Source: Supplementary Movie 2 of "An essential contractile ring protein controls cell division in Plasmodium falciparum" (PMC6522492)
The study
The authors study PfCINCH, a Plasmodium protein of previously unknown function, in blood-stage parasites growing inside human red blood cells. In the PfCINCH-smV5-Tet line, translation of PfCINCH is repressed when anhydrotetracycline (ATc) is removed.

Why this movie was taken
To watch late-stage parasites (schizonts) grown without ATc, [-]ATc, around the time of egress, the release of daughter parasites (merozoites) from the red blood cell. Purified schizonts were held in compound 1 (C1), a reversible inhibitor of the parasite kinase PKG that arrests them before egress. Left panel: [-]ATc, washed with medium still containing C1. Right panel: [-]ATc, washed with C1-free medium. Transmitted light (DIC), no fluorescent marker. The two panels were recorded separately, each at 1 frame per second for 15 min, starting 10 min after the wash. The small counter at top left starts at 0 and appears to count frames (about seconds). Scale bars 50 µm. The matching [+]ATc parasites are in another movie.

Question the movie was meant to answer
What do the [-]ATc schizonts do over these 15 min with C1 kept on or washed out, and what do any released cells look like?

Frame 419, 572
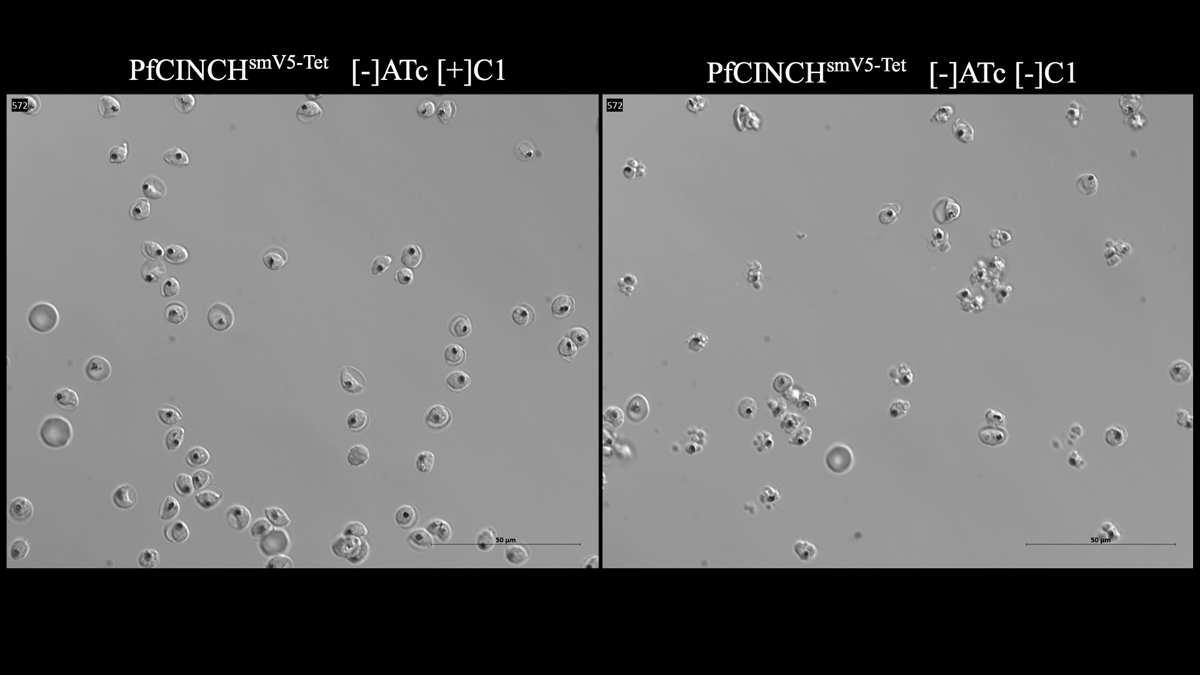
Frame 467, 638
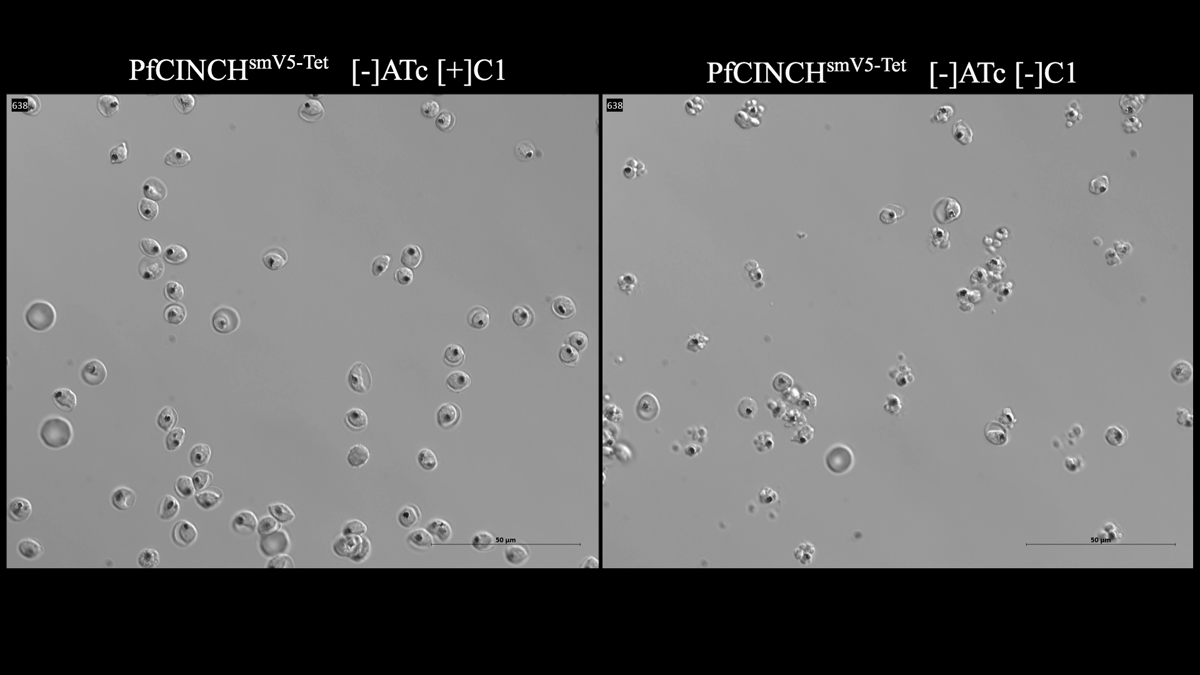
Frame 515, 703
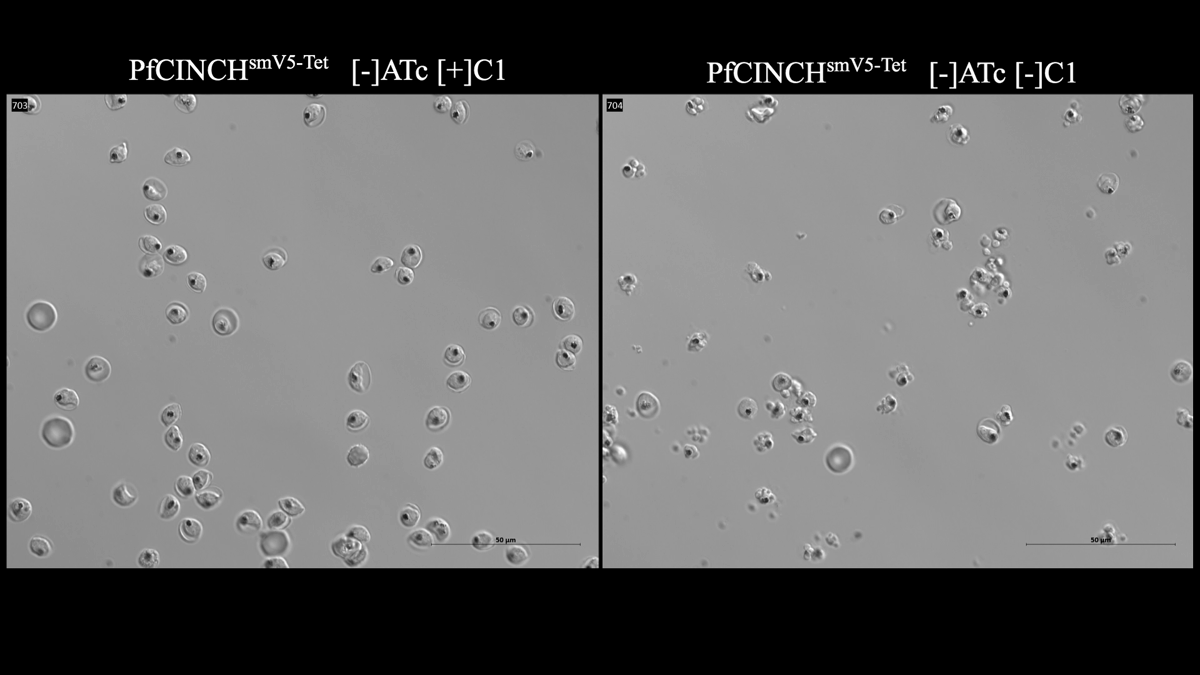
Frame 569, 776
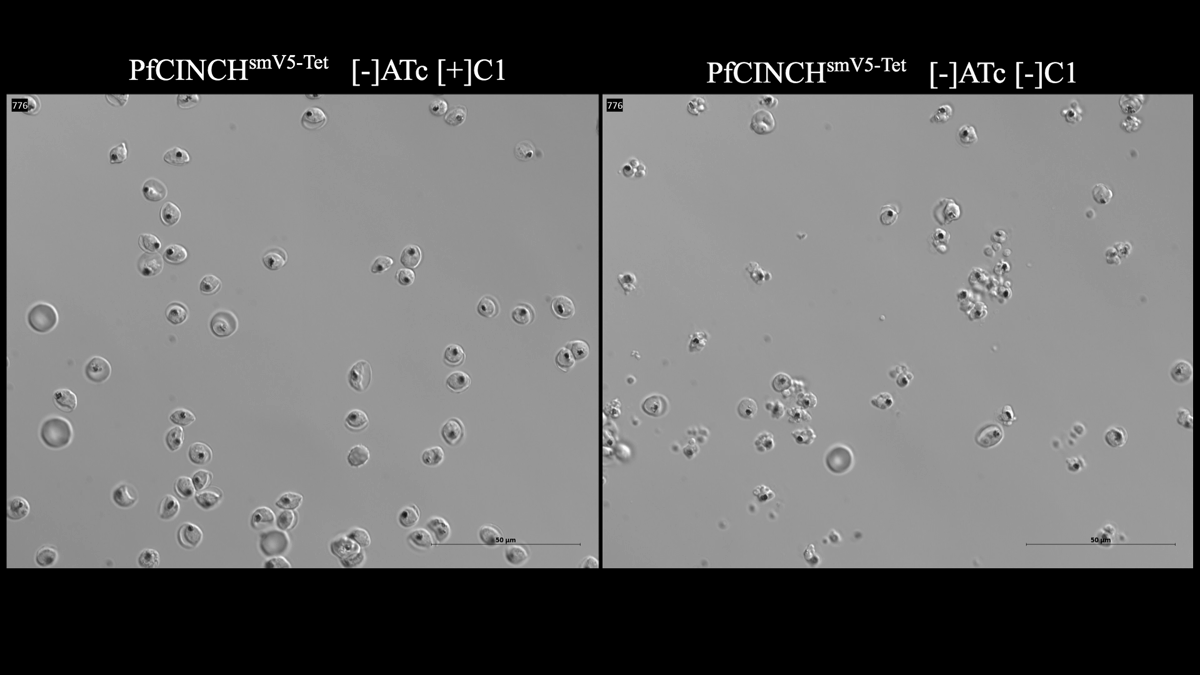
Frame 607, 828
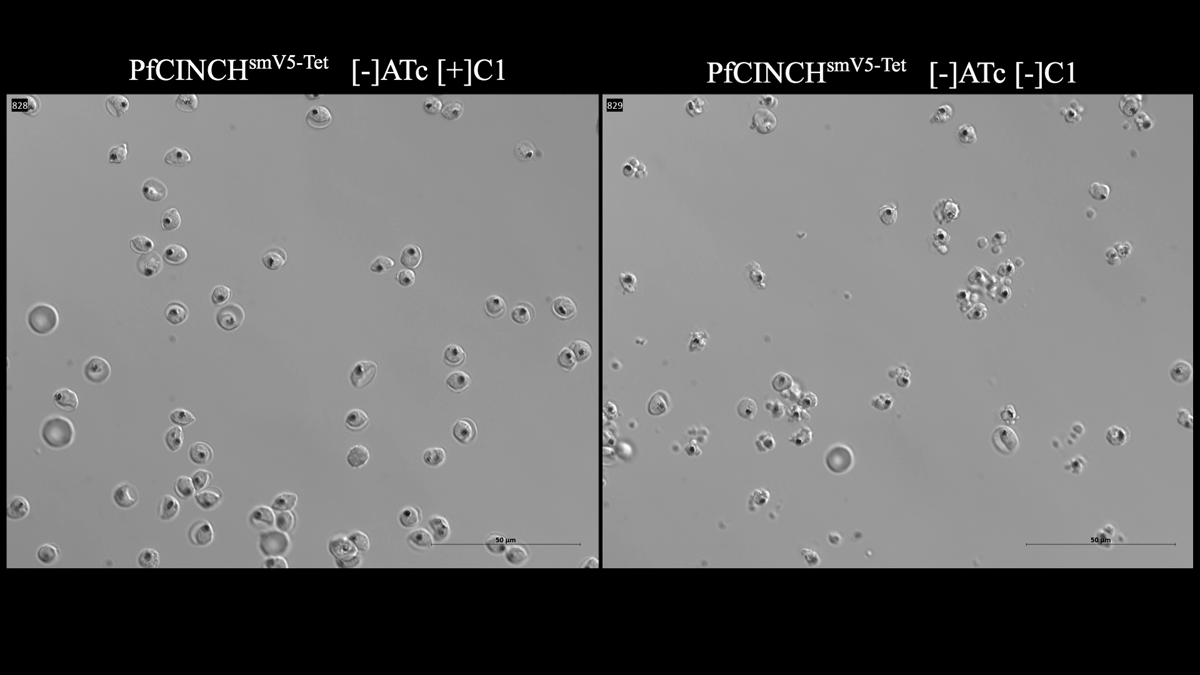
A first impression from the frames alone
A multi-lobed, pigment-free piece leaves as a unit, so daughters may be joined to each other and not only to the residual body. By the earlier close notes, this parasite breaks into pieces at about clock 645-658. By clock 703 one piece with several lobes is moving away from the pigmented part, and by clock 776 it is well clear. The simplest account of PfCINCH loss is daughters held by their bases to the residual body that contains the haemozoin. That account predicts either pigmented rosettes or single freed daughters. A pigment-free piece that keeps several lobes suggests daughter-to-daughter fusion, a residual cytoplasm divided into more than one body, or weak breakage lines between groups. The joined anatomy is inference, because DIC cannot show membrane continuity.

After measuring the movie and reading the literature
Malaria daughter cells leave as a stuck clump
In one malaria parasite short of the division protein PfCINCH, a pigment-free clump about four times the area of a single daughter drifted off as one piece, which fits the paper's own statement and stained images that daughters often stay joined to each other.

A normal schizont scatters single merozoites and leaves a residual body with the dark haemozoin crystal. Without PfCINCH the contractile ring that separates daughters fails. The finding asks whether one pigment-free, multi-lobed piece means daughters are joined to each other.

The decisive test, membrane continuity between the lobes of this piece, cannot be run on DIC. What follows is about one event.

The observation holds. The lower-edge parasite is lobed at frame 467 and has burst by frame 473. A cluster of about five beads lies above the pigmented part at frame 501 and is separate from frame 521. It covers 184-251 px against 46-66 px for a small unit from the same parasite and 49 px for an isolated control merozoite; a stricter setting gave about twice a single. It has no in-focus pigment. It stays compact while the small unit drifts past and leaves. Lobes are resolved only to about frame 519; later it is blurred and nearly still. Images refresh about every 6.5 counter units, so separation is coarsely sampled.

The interpretation is partly supported. Of four pigment-free groups whose release could be seen, two stayed compact, one came apart into three bodies, and one was a loose ring that rearranged. Travelling together therefore does not prove joining. Most control daughters were separate, but pairs and small clumps occur there too.

The source paper already makes the point. Its text says released merozoites vary in size and frequently remain attached to each other or the digestive vacuole, and its scoring covers attachment to the residual body or to one another, with 25 of 25 knockdown events aberrant. Fig. 2e shows pigment-free bodies beside a pigmented one. Fig. 3b shows released pieces away from pigment, one a lobed piece with more than one DNA signal in one outline. TEM and FIB-SEM show joined daughters and pigment-free multi-organelle daughters. The same live behaviour was reported earlier for PfMOP, where merozoites free of the residual vacuole stayed partly attached to each other. The first reader's contrast, pigmented rosettes or single daughters only, is therefore not what the authors proposed.

Divided residual cytoplasm and preferred breakage lines are untested. How often pigment-free groups leave is not reported, and four groups picked by eye cannot give a rate. The finding is real but already in the source paper, so I score it low.

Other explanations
1. Complete daughters stuck side by side: about 0.25. For: the (985,240) group separated and the (698,435) ring rearranged; control pairs and clumps. Against: this piece never loosened, although it was nearly still after f597.
2. A membrane remnant carrying one or two daughters: about 0.07. For: smooth round late look. Against: bead-like lobes at f497-519, following lobes seen inside the cell at f467.
3. Haemozoin hidden out of focus: about 0.03. For: piece slightly darker (-66) than other pigment-free bodies (to -56). Against: no dark spot while lobes were in focus.
4. Codec artefact: frames are repeated, but this cannot make a separate body; rejected.

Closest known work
Nearest: PMC6522492 (source, opened): same line and movie; daughters attached to each other or to the vacuole, with stain and EM support. Left as new: only this individual trajectory.
PMC4853479 (PfMOP knockdown, opened): live microscopy; "multiple merozoites that were free from the residual vacuole remained partially attached to each other". Same behaviour, different gene, 2016.
PMC11175456 (opened): PfCen2-deficient merozoites, both separated from and attached to the residual body, have larger basal complexes. Fixed cells.
PMC7302870 (opened): wild type, eight merozoites still on the residual body at vacuole rupture.
PMC8653832 (PfMORN1, opened): background on multiheaded Toxoplasma joined at basal ends.
PMC5557482, PMC6688858 (listing only): actin and formin cytokinesis relatives.

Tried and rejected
Automatic lobe counting was unstable. Whole-field area comparison failed as a clump count because dense control rosettes merge. The late smooth outline was not read as fusion, since the piece is out of focus. The V-shaped object at (800,235) was not counted: nothing in the movie shows its release. Searches for newer work on conjoined merozoites found nothing closer than PfMOP.

